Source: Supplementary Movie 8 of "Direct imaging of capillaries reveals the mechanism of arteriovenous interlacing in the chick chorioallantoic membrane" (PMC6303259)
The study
The authors film blood vessels in the chorioallantoic membrane (CAM, a thin extraembryonic membrane) of living chicken embryos grown without a shell in a plastic cup, to ask how arteries and veins come to be arranged as they are.

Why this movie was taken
It is a long time-lapse of untreated CAM vessels, covering 48 hours between days 10 and 12 of development, at magnification 2.5X. There is no fluorescent dye or label: red blood cells serve as natural tracers. Each image is computed from a short video (typically 50-300 raw frames) that is sorted for sharpness, aligned and projected. Green is a false colour; bright means red cells passed there, so vessels without flow are not seen. Whether this is the lumen or the average-flow version is not stated. Single panel, no printed clock, scale bar or vessel labels in the frames seen; the frame interval is not stated (about 15 min if the 186 frames are even).

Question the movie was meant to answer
How do arterioles and the vessels around them change in shape, size and position over two days?

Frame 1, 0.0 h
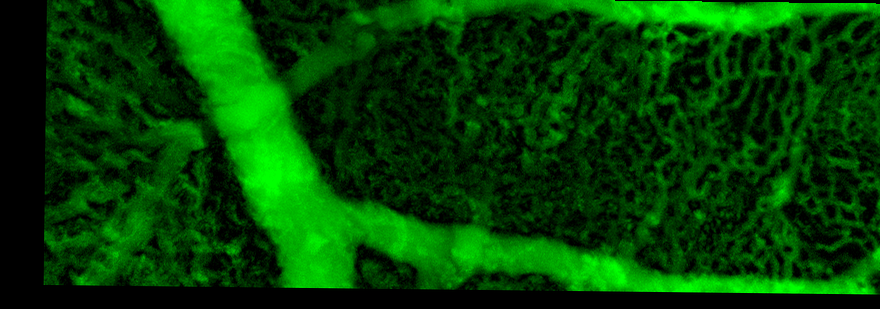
The chick chorioallantoic membrane is the embryo's gas-exchange organ. Arteries bring oxygen-poor blood from the embryo to a flat capillary bed beneath the outer surface, and veins carry oxygenated blood back. Red cells alone trace these vessels, so dark areas may be tissue between capillaries or capillaries without flow.

At day 10 the network is already hierarchical and perfused. A broad trunk gives off a large side branch that tapers away from it, while a second large vessel runs roughly parallel to that branch and continues as a dimmer segment toward the trunk. Between them lies a fine capillary mesh, ladder-like and clearly resolved far from the trunk but fainter near it. On the trunk's other side, another dim vessel ends bluntly across a dark gap. It may dive under the trunk, perhaps continuing as the dim segment opposite, or its link may lie out of focus. The dark margin along the trunk suggests few perfused capillaries there, although shadowing by the thick vessel could contribute.

Arteries cannot be told from veins here, because flow direction is not shown. In other vascular beds, sustained flow enlarges some channels while poorly perfused ones regress. The next two days test whether calibre, branching and capillary connections remodel here.

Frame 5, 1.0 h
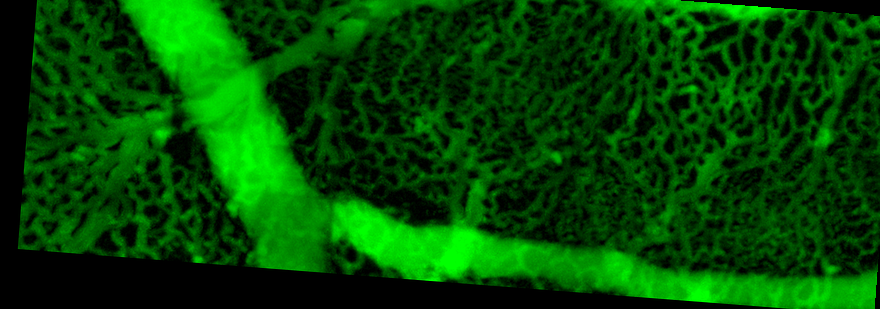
The main vessels keep their arrangement over this hour, with no clear change in calibre or branching, but the bed that carries them is already spreading. Landmarks around the trunk and side branch move apart by roughly a tenth along the bed and about half that across it. Growth alone would hardly be so fast, so the membrane is probably also being stretched or settling, and uneven frame timing could contribute.

The view of perfusion improves as well. Red cells now trace a continuous honeycomb of capillaries close to both sides of the trunk, leaving a narrower dark margin. The faint mesh there at 0.0 h was therefore probably mostly poor focus, not missing flow, and capillaries need not have sprouted.

The vessel that seemed to end bluntly now lines up, through a band across the trunk, with the dim segment opposite. This supports a crossing rather than a junction, though depth order remains unclear. Such a crossing would fit an artery passing a vein, but flow direction is still needed to identify either. Fine vessels converge on this crossing vessel, and short twigs link the large side branch to the mesh, plausible routes for collecting or delivering blood.

The straight-edged dimming at the branch's base is probably image processing, not blocked flow.

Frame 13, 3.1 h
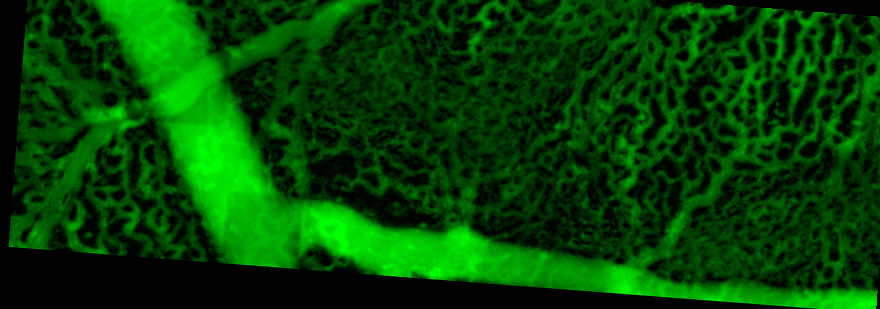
The large vessels keep their layout while the bed spreads by nearly another tenth, and one small connection to the mesh has become better defined. A twig joining the side branch well away from the trunk was barely distinguishable from the capillaries at 1.0 h. Red cells now trace it as a smooth, continuous channel fanning into the honeycomb. It was already stronger by 1.3 h and has persisted, so this is more than flicker. More red cells may be taking this path, perhaps the start of a capillary route widening into a small arteriole or venule, but a shift in focus could also reveal a vessel already there. The twig nearer the trunk fades as its surrounding mesh blurs, so its regression cannot be claimed.

The crossing band persists and still meets the fork beside the trunk, strengthening the case for a crossing. The trunk and side branch also form one unbroken lumen at their junction whenever the straight-edged patch weakens, supporting a processing artefact.

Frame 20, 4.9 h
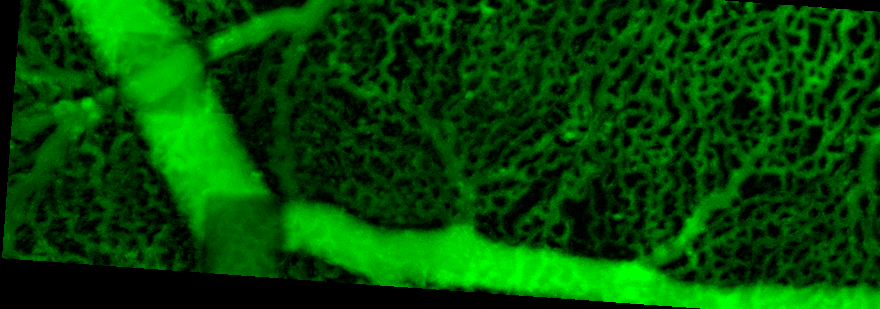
The far twig of the side branch is becoming a more established route into the honeycomb. From about 4.2 h red cells trace its stem as broader and more continuous, and it stays that way. This fits gradual widening by sustained flow, although focus may exaggerate it. The twig nearer the trunk reappears at 4.9 h with feeders spreading into the mesh, so its earlier fading was not regression.

A dim vessel from the crossing vessel alongside the trunk is now continuous almost to the side branch's base. Its blur suggests it lies deeper. It could pass beneath or connect there; if the two large vessels are an artery and a vein, a connection would be a shunt around the capillaries, so overlap in depth is the more cautious reading.

The landmarks have moved apart by a further 5 to 8 per cent while the layout is preserved. The capillary mesh does not coarsen with them, so a change of magnification is unlikely; the membrane is growing or stretching and carrying its vessels along.

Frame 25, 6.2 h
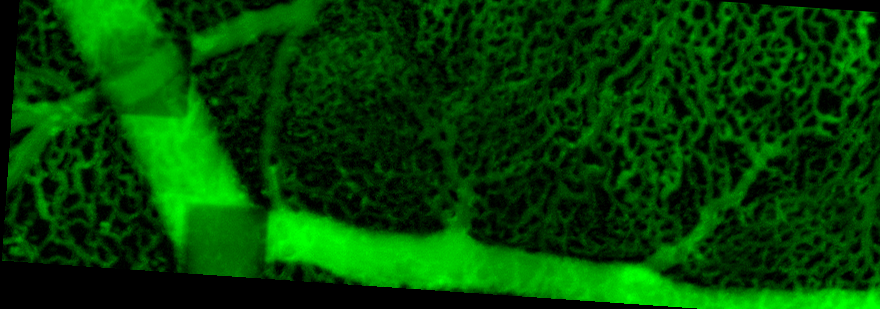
The large vessels keep their layout and show no convincing change in calibre, so remodelling remains slow at this level. The clearest gain is the slender vessel running from the crossing vessel alongside the trunk. From 5.7 h red cells trace it more distinctly, and by 6.2 h it has sharper walls and reaches the side branch's margin. This makes a real, perfused vessel more certain and weakens my suggestion that it lies deep, because its blur was at least partly focus. Its bright end beside the branch appears only at 6.2 h, so whether it joins, dives beneath or breaks into capillaries there is still open.

Capillaries on the trunk's opposite side stay well resolved from 5.4 h as a coarse, perfused honeycomb; better focus explains this more simply than new growth. Both side-branch twigs persist without clear further widening. The trunk and twigs continue to separate by about 4 to 5 per cent while the mesh keeps its spacing, which fits membrane growth or stretch.

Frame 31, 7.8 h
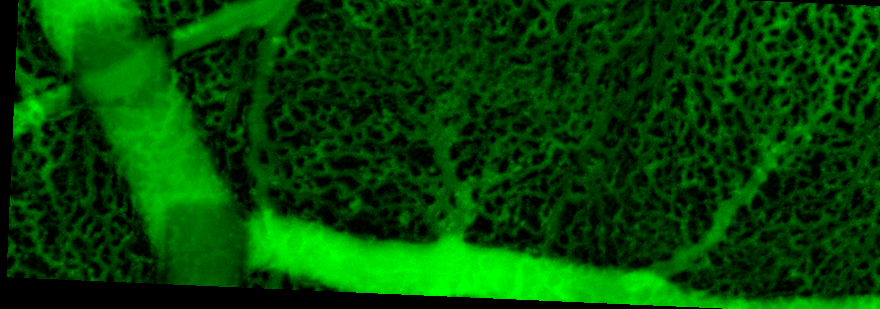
The side branch's far twig now drains or feeds a longer stretch of the capillary bed. At 6.2 h its clear channel broke up at a small fork in the honeycomb, but from 7.3 h red cells trace a path continuing well beyond it, and this persists to 7.8 h. Flow has probably concentrated along existing capillaries, widening them into an extension of the vessel; sharper focus on the outer mesh could account for part of this. No sprout is visible, although a sprout without flow would not show here.

The slender vessel beside the trunk stays perfused right up to the side branch's margin. The bright end seen at 6.2 h was gone by 6.5 h, so it was not a lasting structure. Around it, red cells fill capillary loops from 7.3 h, so it may exchange blood with this mesh, but a junction with the branch remains unproven.

Large calibres show no clear change, while branch landmarks separate by roughly 5%, again suggesting membrane expansion.

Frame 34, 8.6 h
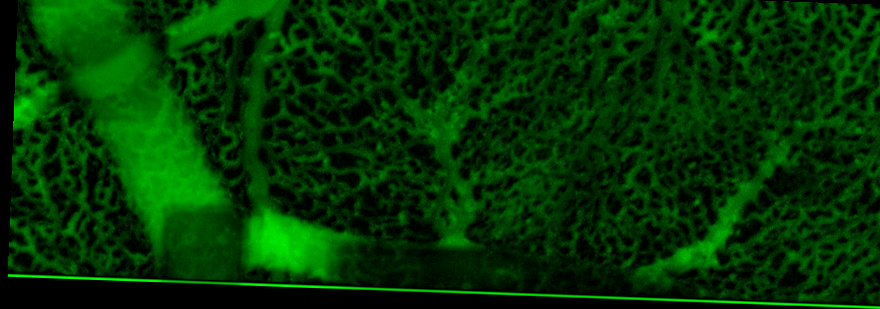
The side branch almost certainly keeps carrying blood, although most of its lumen goes dark by 8.6 h. Both twigs still carry red cells right up to its margin, and the dark stretch appears within a single frame, with an abrupt straight edge and a bright line along the image border. That fits a processing fault better than a vessel closing. Faint loops within the darkened stretch, and a mesh-like texture over the branch at 8.3 h, suggest that the capillary sheet continues above the large vessel.

The twig nearer the trunk now opens into a fan of small feeders, with capillaries converging on it. Its stem was already there at 7.8 h, so this is probably clearer focus after the general blur at 8.0 h, not new growth. The slender vessel beside the trunk stays perfused, with distinct walls.

The far twig's extension is faint at 8.6 h, but red cells still traced it at 8.3 h, so this is more likely a change of focus than lost flow. No further remodelling is evident over this short interval.

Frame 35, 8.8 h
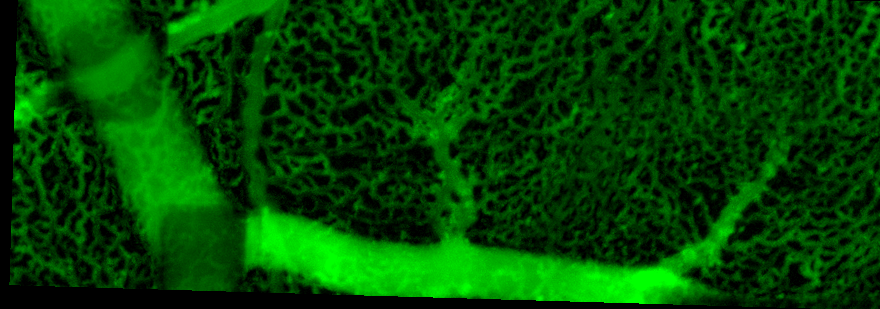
The side branch is open and again carries red cells between the trunk and the far twig, and its calibre and outline there match those before the dark stretch. Only its tapering end beyond the far twig is still dim. A vessel that had closed would be unlikely to refill this completely within a quarter of an hour, so the processing fault proposed at 8.6 h is now well supported.

With its lumen visible again, the branch joins the nearer twig through a flared, continuous mouth, so blood can pass directly between them. The twig's stem is not a simple tube: small dark islands persist within it in both frames, with red cells passing around them. These may be tissue islands between capillaries that are merging into a larger channel, a process described by time-lapse in the CAM [PMC8669669]. Intussusceptive pillars splitting a vessel, or capillaries lying over the stem, would look similar. Islands shrinking or disappearing later would favour merging.

The far twig and slender vessel remain perfused, with no convincing remodelling over this interval.

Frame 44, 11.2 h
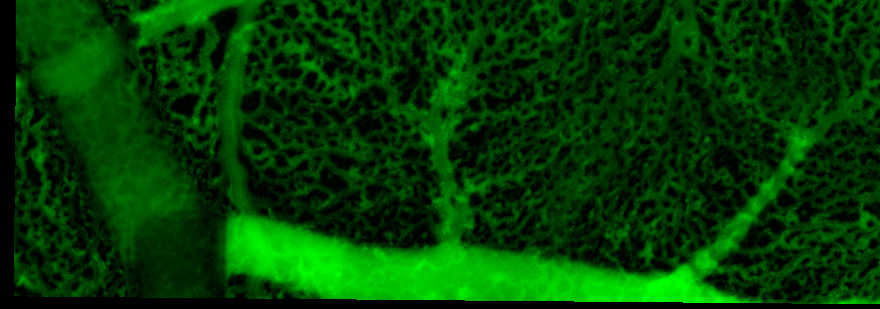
The far twig is consolidating into a small vessel with its own branch point. From 9.3 h red cells follow a path beyond its outer end, and by 11.2 h the twig forks there into sustained channels. This route has now been seen repeatedly since 7.3 h, so flow may be widening existing capillaries, though better focus could contribute. The stem has lost its earlier kinks and carries bright swellings at fairly regular intervals, which could mark side capillaries entering its flanks.

Between the two twigs, another small vessel becomes perceptible from about 9.6 h and is distinct by 11.2 h, with capillaries converging on it from the opposite side of the bed. If it belongs to the opposite vessel type, the capillaries between it and the twigs would form the exchange zone, an early sign of interlacing; flow direction is needed to test this.

The slender vessel now bends clearly beside the branch, with sharper walls. Dark islands persist near the nearer twig's base, giving no clear support for merging. The branch's landmarks separate by a further 7 to 8 per cent with no coarsening of the mesh, fitting membrane expansion. The trunk's progressive dimming need not mean less flow.

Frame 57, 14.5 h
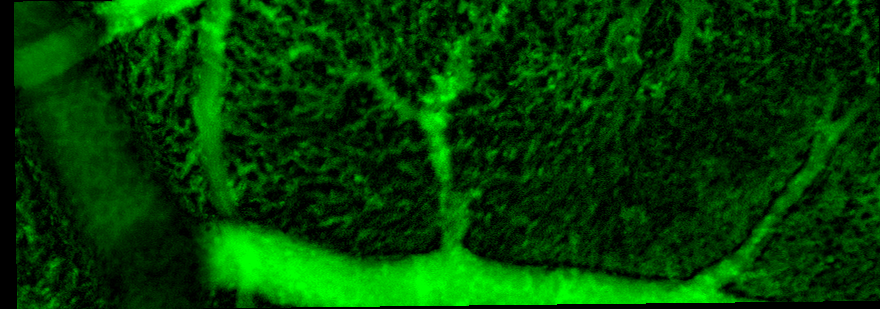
The nearer twig is becoming a small branching tree. Where capillaries merely converged on its outer end at 11.2 h, red cells trace a faint second arm by 12.2 h, which is distinct from 13.5 h and makes a clear Y by 14.5 h. Flow is probably enlarging a path through the existing mesh; no sprout is visible, though one without flow would not show. The stem also looks smoother, as merging capillaries would produce, though its base remains uneven.

The slender vessel beside the trunk widens by about a third between 11.2 and 13 h, well ahead of the bed's expansion, and loses part of its bend. It looks wider in sharp frames too, so blur is not the main reason; growth under sustained flow is the likely one. A brighter band across the side branch repeatedly lines up with its end, and by 14.5 h a faint segment continues on the far side. This favours overlap without a junction.

Branch landmarks separate by 8 to 11 per cent, fitting membrane expansion. The capillary loss and dark-edged far twig at 14.5 h probably reflect altered focus, because the mesh was perfused at 14.0 h.

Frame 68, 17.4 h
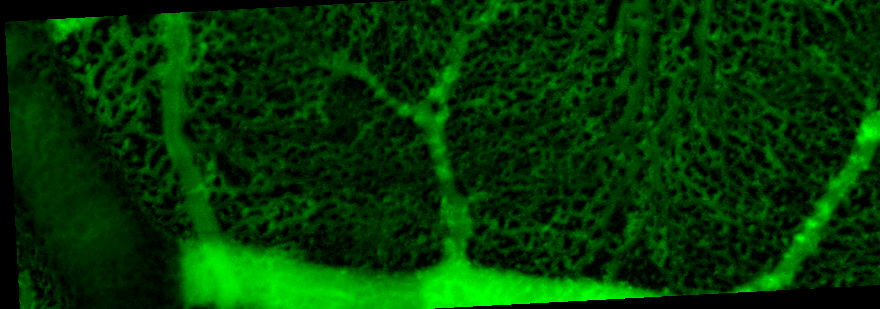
The capillary bed between the two twigs is being organised around a vessel system approaching from the opposite side. At 14.5 h only short segments showed there. From 15.0 h red cells trace dim lengthwise channels, and by 17.4 h these reach deep between the twigs toward the side branch, with side capillaries slanting into them. Flow is probably enlarging favoured paths through the existing mesh, since no sprout is visible, although the early gain partly reflects focus. The mesh's return by 15.0 h confirms that its loss at 14.5 h was optical. If these channels are of the opposite type to the twigs, this is interlacing taking shape, but flow direction is unknown.

The nearer twig's Y persists with clearer, more continuous arms, so it is a lasting tree. The far twig remains well perfused, but its outer fork drifts out of view.

Landmarks separate by roughly a tenth both along and across the bed. The recorded strip keeps its size and the mesh does not coarsen, so this is fairly even membrane expansion and not a change of scale.

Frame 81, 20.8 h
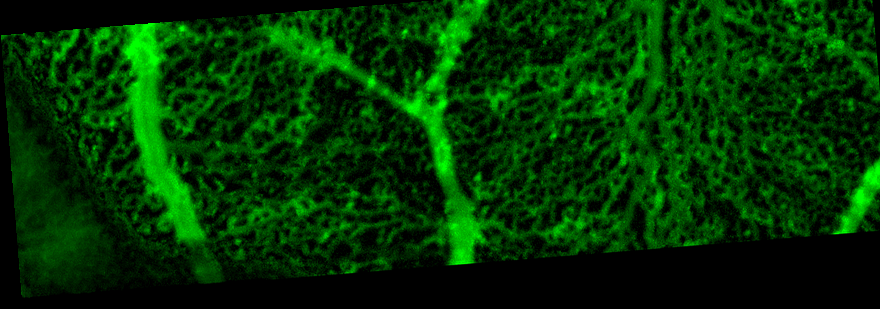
The nearer twig's tree is maturing outward from its fork, and its neighbour from the opposite side is becoming a clearer counterpart. The arm facing the slender vessel now has two parts: by 20.5 h a narrow, beaded tube runs out from the fork and widens abruptly into a flat, lacy stretch still meshed with capillaries. The authors describe arterioles in this movie whose outer segment stays stuck to the ectoderm while the rest detaches from it, and the step would fit such a boundary, although depth is not shown. Small dark islands persist at the fork and in the other arm, so fusion there is incomplete; at 20.8 h brightness partly hides them.

Between the twigs, the opposing channel has gained a feathered set of slanting capillaries, clearest from 19.7 h, so the mesh there is increasingly aligned between the two systems. That is the geometry interlacing would need, if they are of opposite type.

The slender vessel widens slightly and shows lengthwise streaks from 19.7 h, perhaps parallel red-cell streams. At 20.8 h a dim segment continues beyond its blunt bright end, further favouring a crossing.

The side branch darkens in part at 20.5 h and is lost at 20.8 h with a sudden brightening, which suggests processing and a changed crop, not closure or a flow surge. Landmarks separate by another 8 to 10 per cent.

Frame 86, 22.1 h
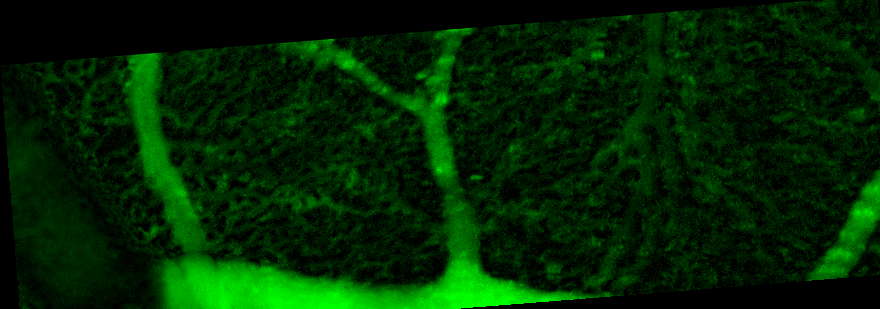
The side branch is again visible carrying red cells from 21.0 h, confirming that its absence at 20.8 h came from processing and cropping. The nearer twig still opens into it through a broad, flared mouth, so their connection has lasted through the remodelling.

The slender vessel behaves differently where it meets the branch. A dim segment usually separates the two, but at 21.3 h its path can be followed as a diagonal band across the branch's brightness. This again favours overlap over a flared junction, although depth order is unresolved.

Between the twigs, the opposing channel keeps its root-like set of slanting capillaries, clearest at 21.0 and 21.8 h, so this alignment is a lasting feature. The twig's arm on that side remains beaded, with small dark gaps near the fork. The other arm keeps its narrow inner tube and wider, lacy outer stretch, so that division is also lasting.

The mesh blurs at 21.5 h, recovers by 21.8 h and fades again at 22.1 h, which fits focus or motion better than capillary loss. Calibres and landmark spacing show no convincing change.

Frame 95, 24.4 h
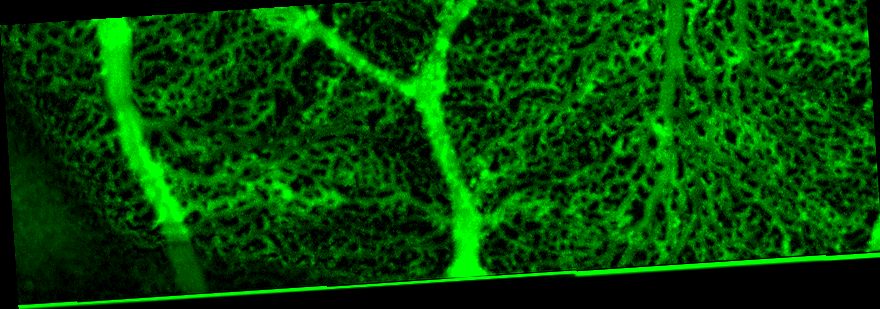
The slender vessel is feeding or draining the capillary bed beside it while its main stream passes the side branch. From 22.3 h red cells trace a beaded capillary route leaving its flank, close to the branch. By 23.9 h roughly parallel routes reach across the mesh toward the nearer twig's base. If these two vessels are an artery and a vein, this is an exchange path, but flow direction remains unknown.

At 23.6 h, and more clearly at 24.4 h, the slender vessel continues as a dim segment of similar width and course where the side branch normally lies. That strengthens the case for a crossing; the nearer twig instead keeps its flared mouth. The branch's sudden loss at 24.4 h, with a bright border line and general brightening, again looks like processing.

The opposing channel keeps its slanting capillaries and gains a clearer parallel neighbour, probably mainly through better focus. The nearer twig's right arm looks smoother from 23.9 h, though saturation at 24.4 h may hide gaps. Landmarks separate by several per cent, fitting membrane expansion or registration.

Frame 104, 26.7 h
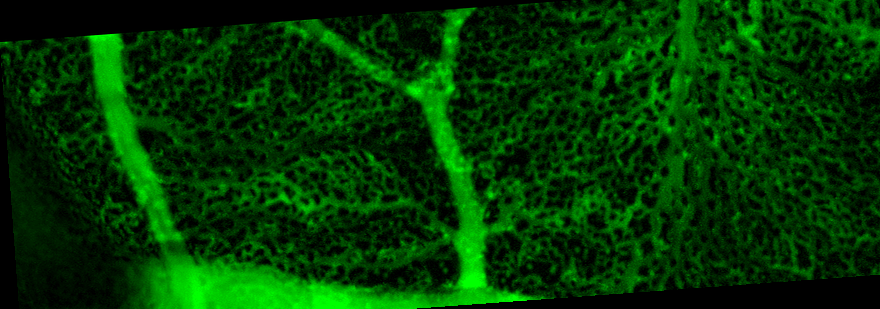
The capillary routes between the slender vessel and the nearer twig persist, so this exchange bed looks established rather than transient. Whenever the mesh is sharp (25.2, 25.9 and 26.7 h), red cells trace a full honeycomb there; its repeated blurring between those times fits focus or motion better than interrupted flow. By 26.7 h, short feeders on both flanks of the twig's base are distinct, and a dim, smooth channel leaves the slender vessel's flank within the mesh. Both were already faintly present, so they may be enlarging slowly, but growth is not shown.

The side branch returns to view from 24.9 h, clearly by 25.2 h, supporting a processing cause for its loss. The slender vessel's course continues as a brighter streak within it, beyond a dim segment at its margin, again favouring a crossing.

Small dark islands reappear at the twig's fork and beaded right arm, so the smoothness I noted at 24.4 h was at least partly saturation. The opposing channel stays perfused deep into the bed, without convincing widening.

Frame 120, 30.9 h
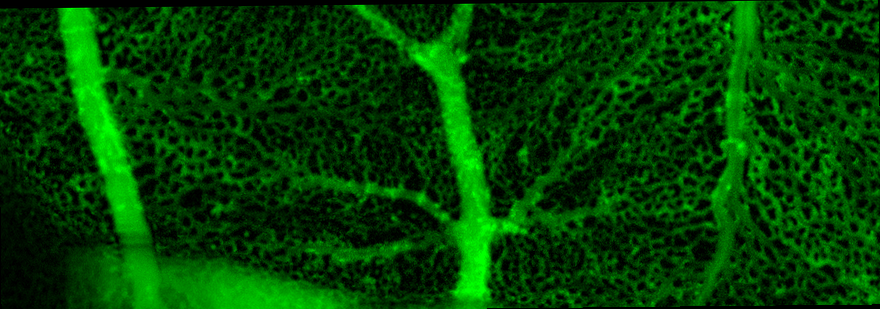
The nearer twig is recruiting capillary paths into side branches. At 26.7 h its base had short feeders losing themselves in the mesh. The upper feeder facing the slender vessel is more continuous by 28.8 h. From 29.6 h red cells trace two long branches on that flank and a forking branch on the other, all smoother by 30.9 h. Flow is probably enlarging and fusing existing capillaries. How fast is uncertain: between 29.3 and 29.6 h the view turns slightly and the bed enlarges by about a tenth in one step, so observation time was probably lost there, and these branches need not have formed within a quarter of an hour.

The opposing channel likewise changes from a dim band into a distinct vessel with slanting tributaries, mostly across the same step. The twig's stem is wider by roughly a fifth. The slender vessel's dim flank channel now extends past the twig's upper side branch under a sharp mesh, so it may lie deeper. Vessel systems are thus interdigitating, as interlacing requires, but flow direction is unknown.

The twig's fork kept a dark gap through 28.8 h and is fuller afterwards, consistent with fusion, though brightness contributes. Landmarks separate by roughly a tenth or more in both directions, much of it in that single step.

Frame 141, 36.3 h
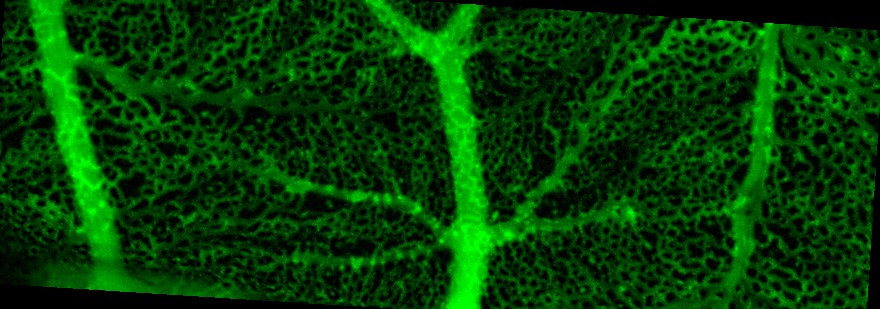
The slender vessel has consolidated a side branch of its own. Its dim flank channel is clearer from 32.7 h and by 34.5 h runs as a smooth, tapering tube from its wall toward the nearer twig. It stays blurred beneath sharp capillaries, supporting a deeper position. A broken-up network of red cells also becomes visible across the slender vessel's face, which suggests that the capillary sheet continues over it; sharper focus probably reveals this. In other CAM time-lapses a capillary mesh re-forms above a new vessel as it sinks [PMC8669669].

On the twig's other flank, the upper branch lengthens toward the opposing system from 33.7 h, and the lower one stays well filled. The upper one is still a lacy strand of loops, while bright beads mark the lower one. The opposing vessel loses its kinked, uneven outline and becomes a smoother stem, which fits lumen fusion or straightening as tissue stretches.

These systems now alternate across the bed, strengthening the interlacing geometry, though flow direction remains unknown. Landmarks separate by nearly a tenth both across and along the bed while the mesh stays equally fine, so the membrane is expanding fairly evenly.

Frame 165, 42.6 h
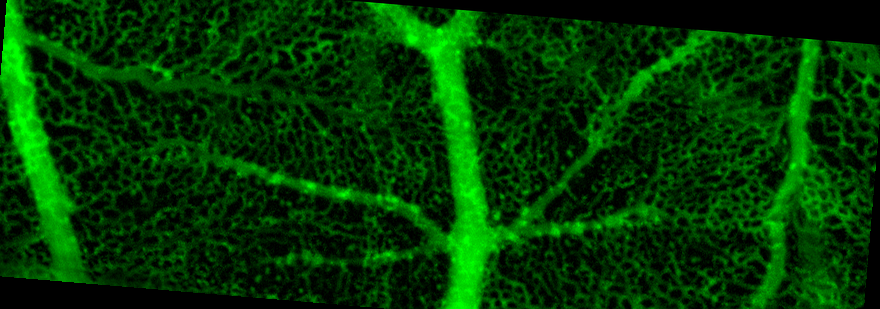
The nearer twig's upper branch facing the opposing vessel is turning into a tube from its root outward, and is probably detaching from the capillary sheet as it does so. At 36.3 h it was a loose strand of capillary loops. From about 39.2 h its inner part narrows and smooths, and by 41.8 h it steps abruptly into a wider, flatter outer part that still holds tissue islands and meets side capillaries. Beside the smooth part the capillaries thin out, leaving a dark gap with isolated red-cell spots. A companion movie by the authors marks the same kind of step where a vessel dives below the sheet, and in other CAM work parallel capillaries fuse, their islands vanish and the finished vessel sinks [PMC8669669]. Depth is not shown here.

The upper branch facing the slender vessel lengthens but stays as beaded as before, like both lower branches. Beads this regular and lasting may be stubs of side capillaries and not unfinished fusion.

The slender vessel's side branch is sharper from 40.5 h and reaches deeper between the twig's branches. Blurred bands near the opposing vessel are visible at 42.6 h but not at 41.8 h, too new to be a branch. That vessel bends again, so its straightening was not sustained.

The systems separate by just over a tenth, with about half as much lengthening along the twig, so growth or stretch is now directional.

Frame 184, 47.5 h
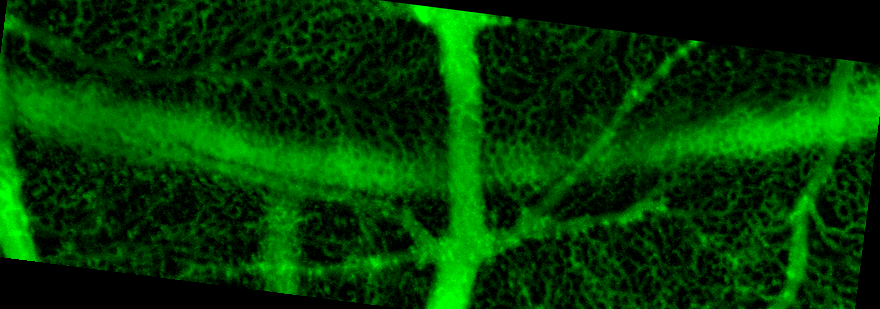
A large blood vessel now lies beneath this bed, but it almost certainly belongs to a deeper layer and has moved into view. Blurred bands appear in different places at 43.3, 45.1 and 45.9 h, and by 47.5 h a broad, branched one spans the field under a still-resolved honeycomb. No vessel of that calibre could form and relocate so fast. The embryo or another membrane, such as the yolk sac, probably shifts underneath.

The twig's own tree keeps its pattern. In its upper branch facing the opposing vessel, the smooth inner tube passes more gradually into the outer part, whose lacy loops are replaced by a narrower, beaded channel by about 45 h. Fusion, and perhaps detachment, thus progress outward along it. From 45.9 h it shares a clearer short stem with the lower branch. The capillary-poor gap between these two branches persists. The upper branch facing the slender vessel is masked at 47.5 h, not lost, since it was perfused at 47.2 h. The main vessels separate by nearly another tenth, consistent with ongoing membrane expansion, while the twig's stem no longer widens.

